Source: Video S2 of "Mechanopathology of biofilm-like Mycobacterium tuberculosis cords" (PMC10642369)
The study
The authors infect mouse and human lung-on-chip models (alveolar epithelial cells and macrophages at an air-liquid interface, over endothelium) and mice with M. tuberculosis (Mtb). They compare wild type (WT), which grows as aligned cords, with a ΔpcaA mutant, which lacks a mycolic acid cyclopropane synthase and forms disordered clumps.

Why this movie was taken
Fixed lung slices cannot show the sequence of encounters between host cells and bacterial aggregates, so these were filmed live in a murine lung-on-chip with epithelial cells producing normal surfactant levels. First half: WT; second half: ΔpcaA; text cards are inserted. Bacteria express tdTomato (shown orange/amber); macrophages are bone marrow-derived and express GFP (shown blue). Epithelial cells carry no described fluorescent label. Wide-field time-lapse, 20x objective; the methods give one z-stack every 1.5 h. The printed clock is in hours; its zero is not stated for this movie, and it reads 144 h in the last frame. Scale bar 50 µm.

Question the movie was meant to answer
What happens to macrophages and to the bacterial aggregate when they meet, and does this differ between WT and ΔpcaA?

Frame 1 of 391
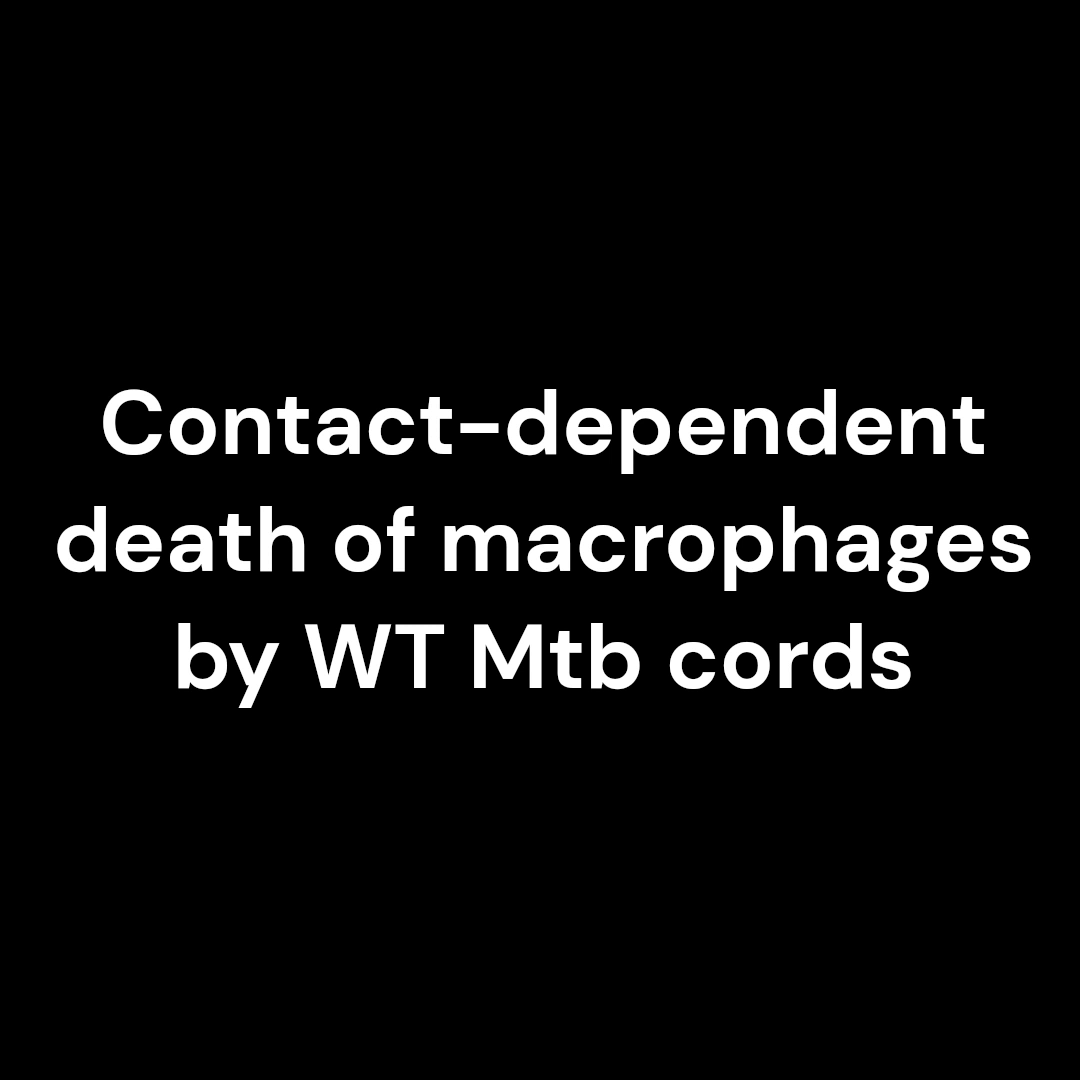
The system is a rebuilt mouse alveolus: epithelial cells make surfactant at an air-liquid interface over endothelium, and GFP-expressing bone marrow-derived macrophages patrol among them. Normally a macrophage crawls over the epithelium, engulfs inhaled bacteria and tries to contain them in phagosomes. Mtb can survive there, partly because its ESX-1 secretion system and surface lipids damage host membranes, as known from other work [PMC7210277]. WT Mtb also produces daughter cells that stay attached side by side, held by a waxy mycolic acid envelope, and so builds aligned cords that may become too large for one macrophage to engulf. Without PcaA, mycolic acids lack a cyclopropane ring and the bacteria form disordered clumps.

The experiment asks whether touching a cord kills macrophages, and whether that depends on the ordered architecture. The tdTomato signal will report bacterial mass and shape. Abrupt loss of cytosolic GFP after contact would suggest membrane rupture, although a macrophage leaving the focal plane could look similar. Macrophages that survive away from the cord would be the key internal comparison.

No cells or bacteria are visible yet. The opening card states the authors' conclusion for WT, contact-dependent death, which the following frames must support.

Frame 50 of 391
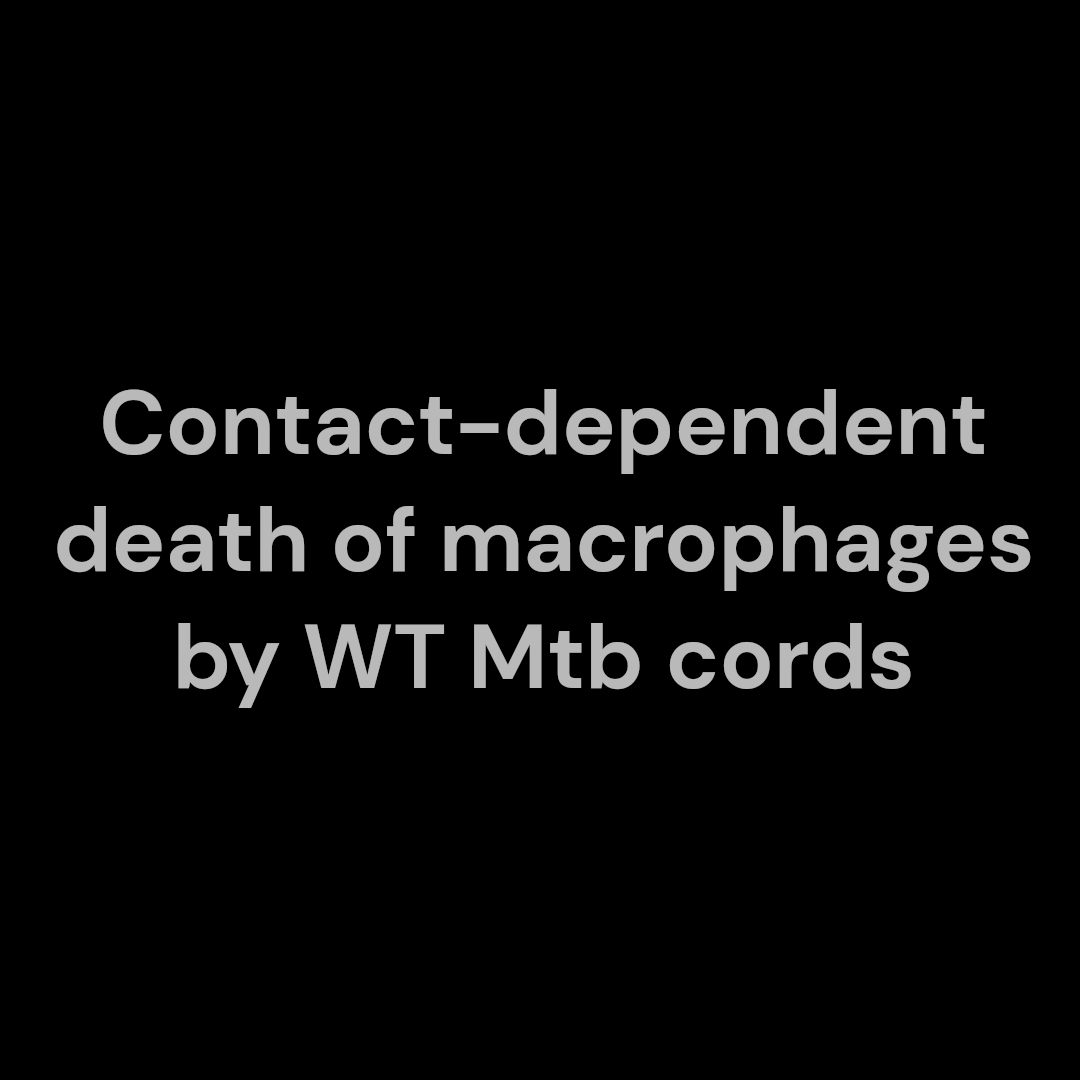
Neither macrophages nor bacteria have come into view: the title card is only fading out, so this interval says nothing yet about how the cells behave, and the claim of contact-dependent death remains untested.

One point matters for reading what follows. The methods give one z-stack every 1.5 h, while a macrophage whose plasma membrane ruptures can lose its cytosolic GFP within minutes, as known from other lytic deaths. Such a death would probably appear as a cell present in one time point and gone or shrunken in the next, with the intermediate steps missed. The order of events, cord contact first and GFP loss afterwards, will therefore be the main evidence, and it will be stronger if several macrophages repeat it at the same cord.

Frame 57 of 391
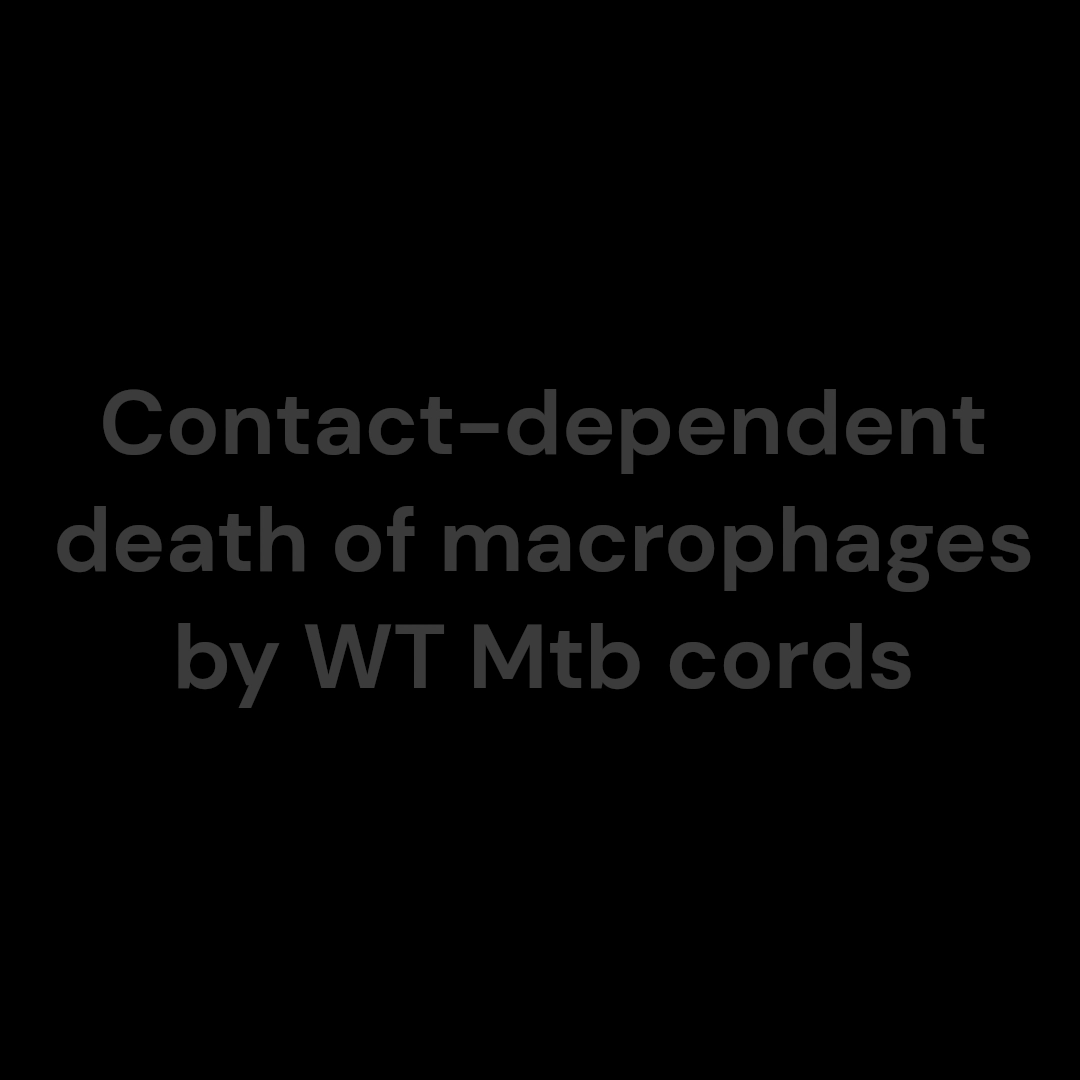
Macrophages and cords are still out of view, because the title card is only fading further, so this interval adds no evidence about contact or death.

When the cells appear, the starting state will decide how much can be concluded. A macrophage that already touches the cord in the first time point has an unknown history of contact, and may already carry intracellular bacteria, whereas one seen to arrive and then lose GFP gives a real contact-to-death order. Bacteria inside a macrophage and bacteria pressed against its outside can also overlap in a wide-field view, so overlap of tdTomato and GFP alone will not show that a cord has been engulfed.

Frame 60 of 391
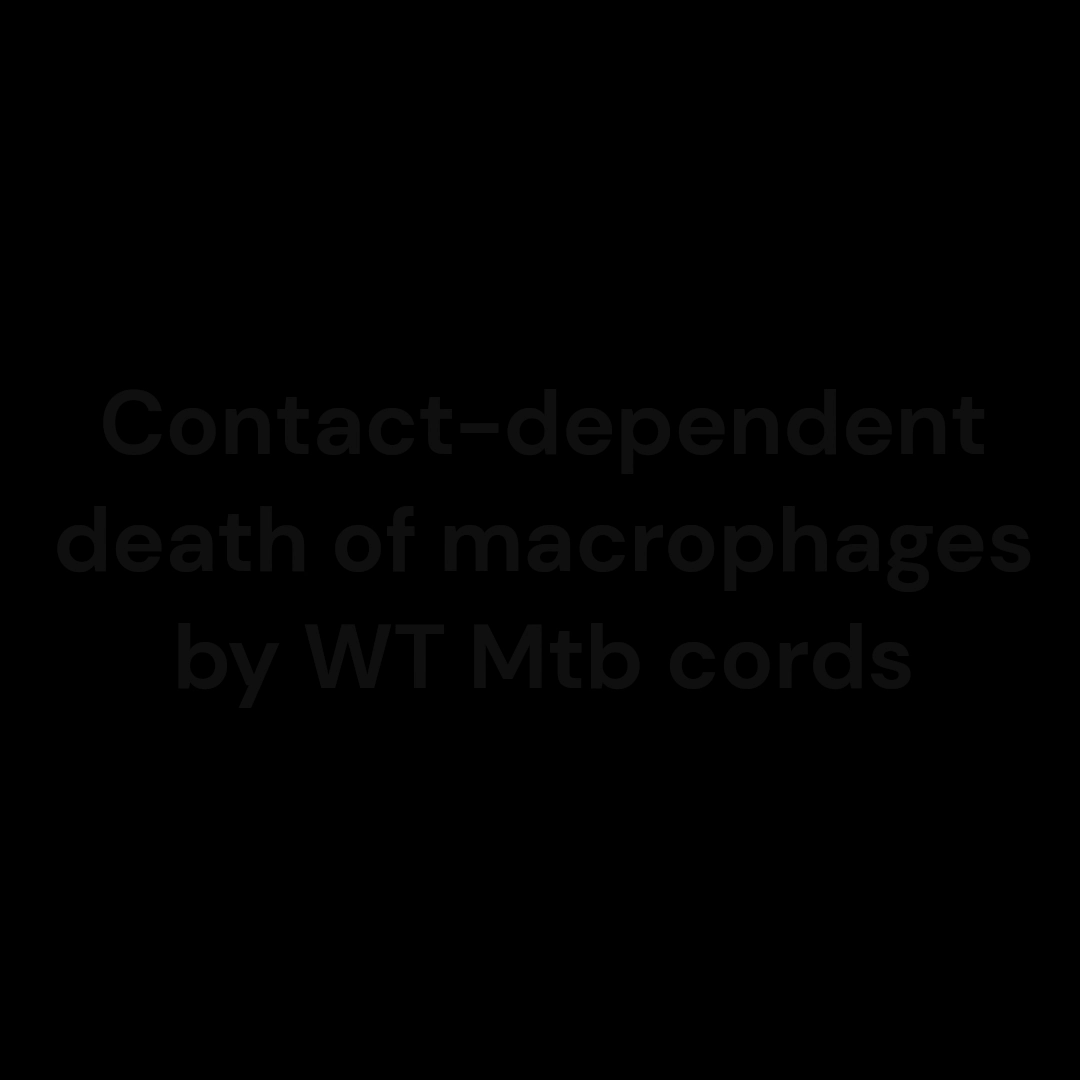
Neither macrophages nor bacteria can be seen yet, as the title card has almost faded out, so this interval shows nothing about contact or death and the WT claim remains untested.

The bacterial side of the encounter will matter as much as the macrophage side. Mtb divides about once a day in rich culture, as known from other work, so growth between neighbouring 1.5 h time points should be slight. A large, sudden change in the tdTomato aggregate would therefore more likely mean that bacteria were moved, pulled apart or released by a host cell, or shifted in focus, than that they multiplied. Slow enlargement over many hours would fit growth, and if it continued after nearby macrophages lost GFP, it would suggest that those cells had failed to contain the cord.

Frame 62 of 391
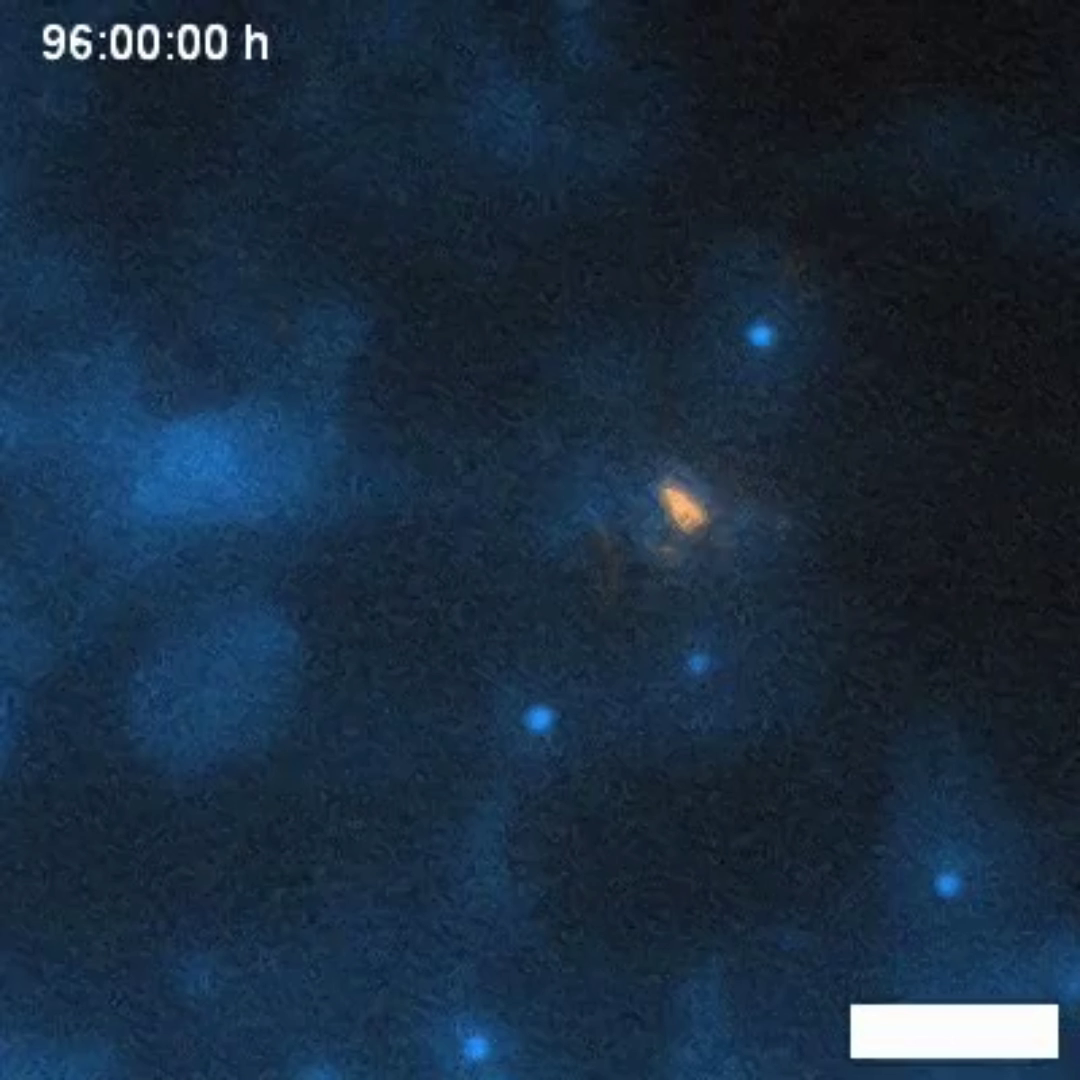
At 96 h the WT bacteria already form a compact aggregate, and a dim GFP-positive cell probably surrounds it, so contact may have begun before the record starts. The dense tdTomato body is about 13 µm long and 7 µm wide, elongated as an aligned cord would be, though individual bacilli are not resolved. Fainter tdTomato strands beside it are probably smaller or out-of-focus bacterial groups.

The GFP signal comes in two forms: compact round spots about 6 µm across, and dim, broad patches tens of micrometres wide. The nearest spot is about 40 µm from the aggregate, and several spots are separated by distances expected from a hexagonal grid with roughly 40 µm spacing. They are therefore probably macrophage cytoplasm dipping into pores of the chip membrane, and the patches around them the thin, spread cells themselves, some out of focus. GFP also extends around the bacteria as one such patch. A host that already touches the cord has an unknown history, so the useful measure will be how long its GFP lasts.

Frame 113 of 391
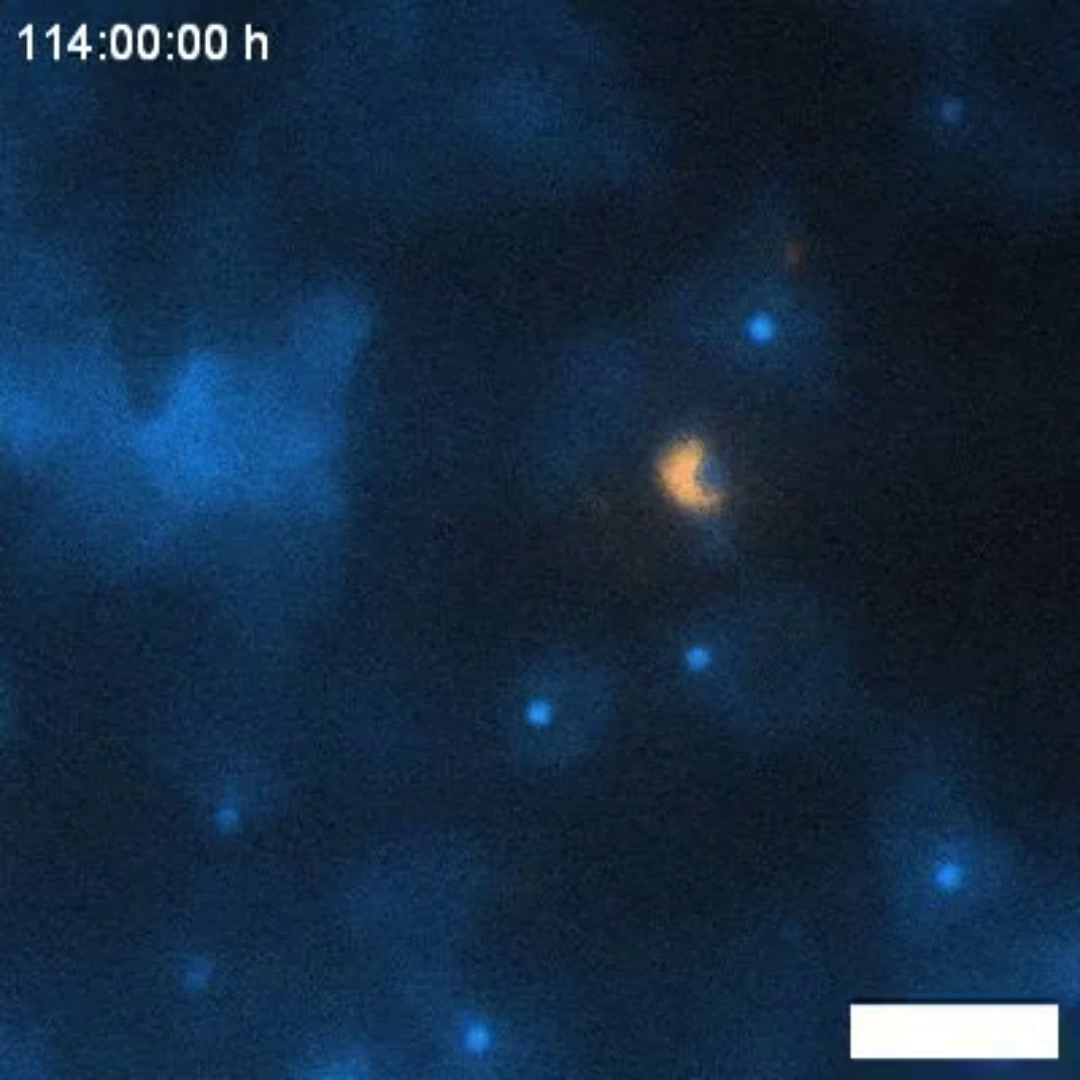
The WT bacteria grow and bend within a host-cell site over these 18 h. The tdTomato area roughly doubles, from about 70 to 130 µm², in steps seen every 4.5 h; the compact rod at 96 and 100.5 h is angular by 105 h and a crescent about 17 by 11 µm by 114 h. Such gradual enlargement fits replication of bacteria that stay attached, and the curve could come from packing around a host nucleus or from a cord bending inside a confined space.

A dim GFP-positive cell occupies the same site throughout. It stretches by 102 h, rounds up to a compact body by 111 h and sends a thin process toward its neighbour by 112.5 h. At 114 h its GFP fills the hollow of the crescent and still overlies the bacteria, so this macrophage is probably alive after at least 18 h of close association.

Other macrophages move and reshape over fixed GFP spots, which fits cells crawling across membrane pores. One more than 100 µm away elongates, then fades, leaving a compact spot. It may have died or left focus without visibly touching this aggregate, so GFP loss alone does not prove contact-dependent killing.

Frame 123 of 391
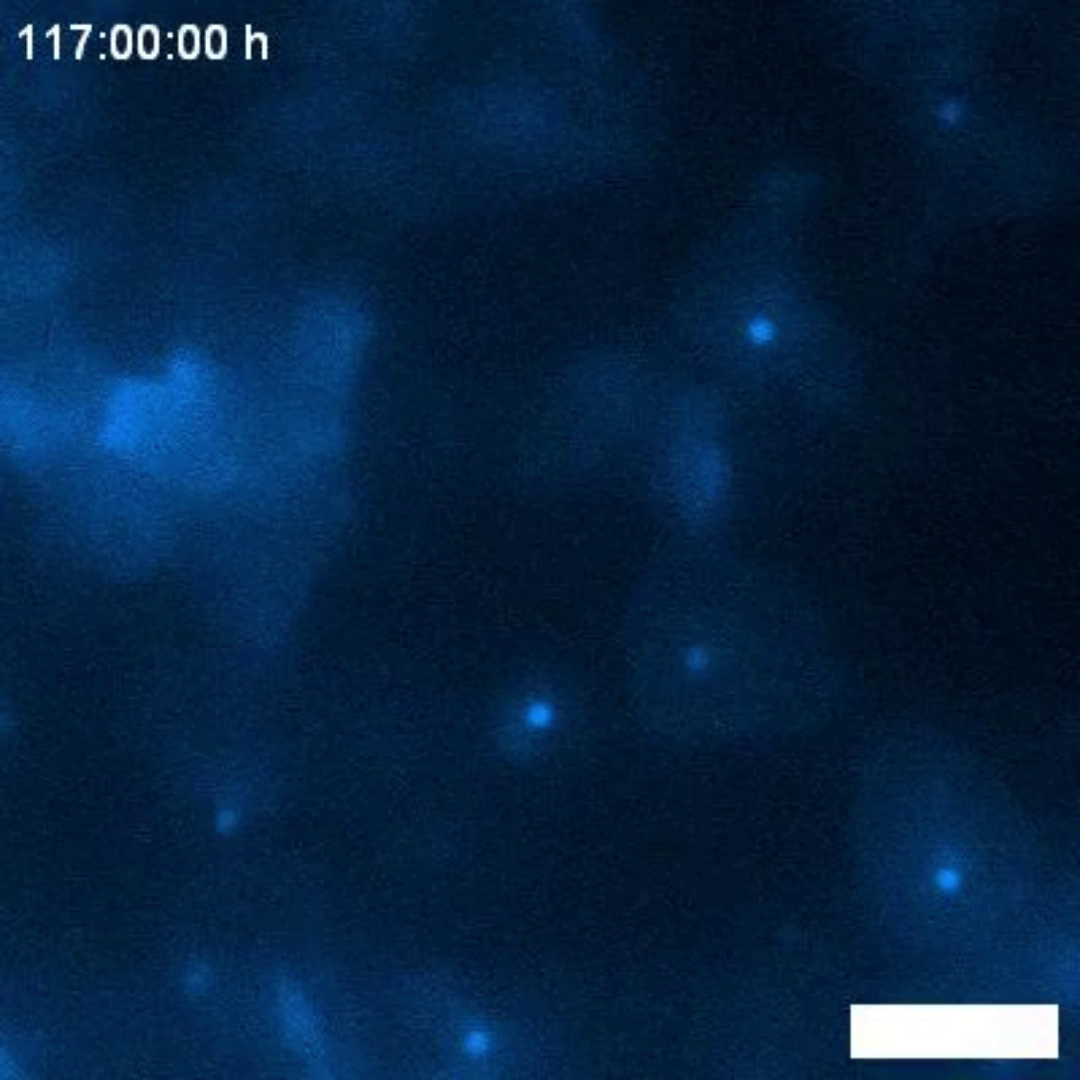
The host cell at the WT aggregate is probably still alive: a GFP-positive body fills the crescent's site at 115.5 h, then narrows by 117 h to a bright part about 14 µm wide with a fainter extension. Retained GFP and continued reshaping argue that its membrane is intact, so about 20 h of close association have not yet caused lysis. Another macrophage moving onto the site remains possible. With no tdTomato at either time point, bacterial growth, uptake and movement cannot be followed.

Away from the aggregate, macrophages remain active. In the large cluster, the brightest GFP region spreads, then gathers at one side, as if a cell is contracting or sliding over its neighbours. Another macrophage elongates and shifts roughly 15 µm in 3 h, while the compact spots stay put, as cytoplasm held in fixed membrane pores would.

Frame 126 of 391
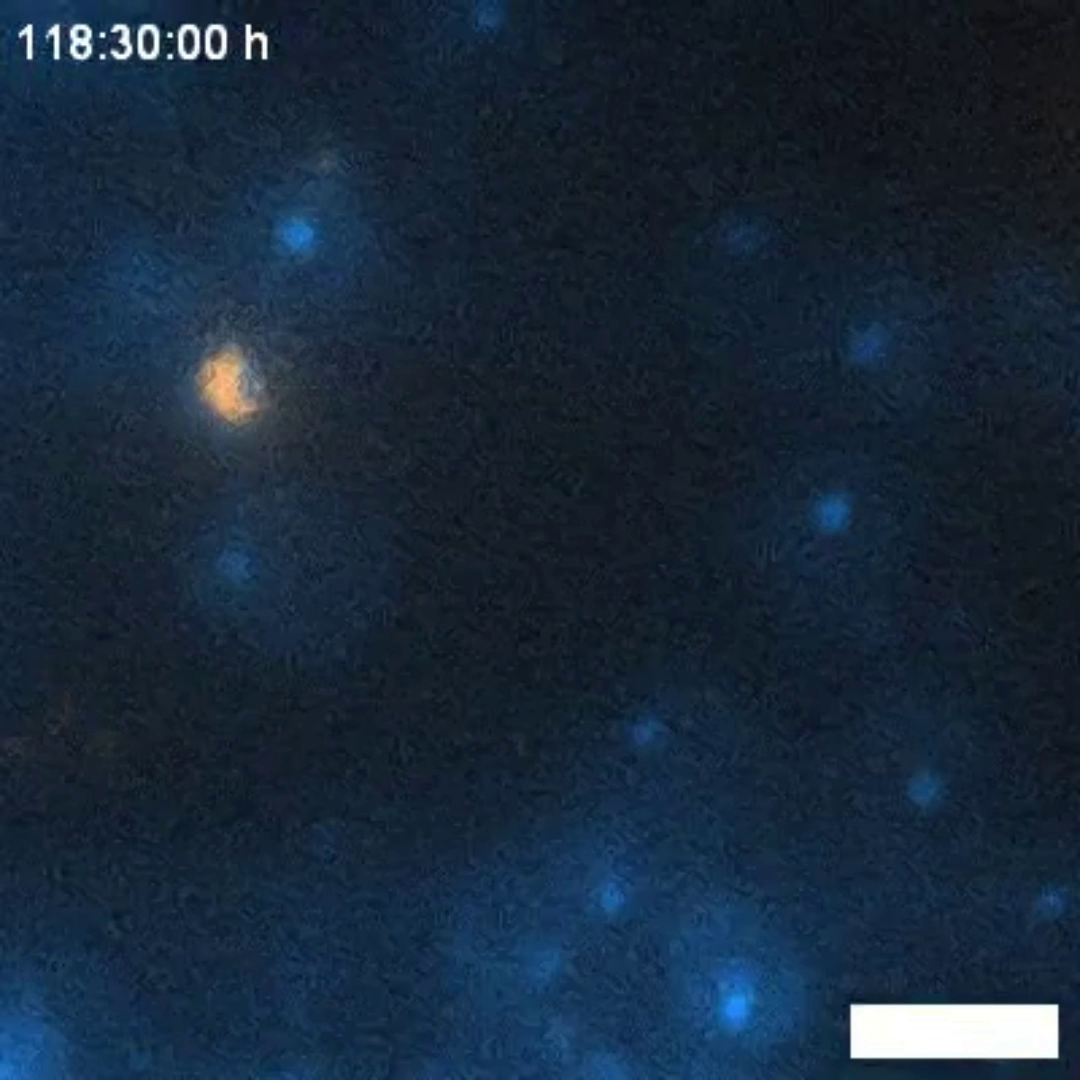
The WT aggregate and its host cell remain together, with no sign that the macrophage has lysed. GFP spots near the site keep their spacing, so the apparent rearrangement is mainly a field shift of about 115 µm, and the large macrophage cluster has left view rather than died.

tdTomato again reports a crescent, about 18 by 12 µm, close to its size at 114 h. The bacteria have therefore neither dispersed nor clearly expanded in 4.5 h, as expected for slow-growing Mtb held together by its envelope. GFP fills the hollow and overlies the bacteria at least as strongly as at 114 h, so the host has kept its cytosol beyond 22 h of association.

Two other bright spots with dim halos are missing from where the shift predicts them. Those macrophages may have withdrawn from their pores, moved away or died, and neither touched the aggregate, so contact killing remains unshown.

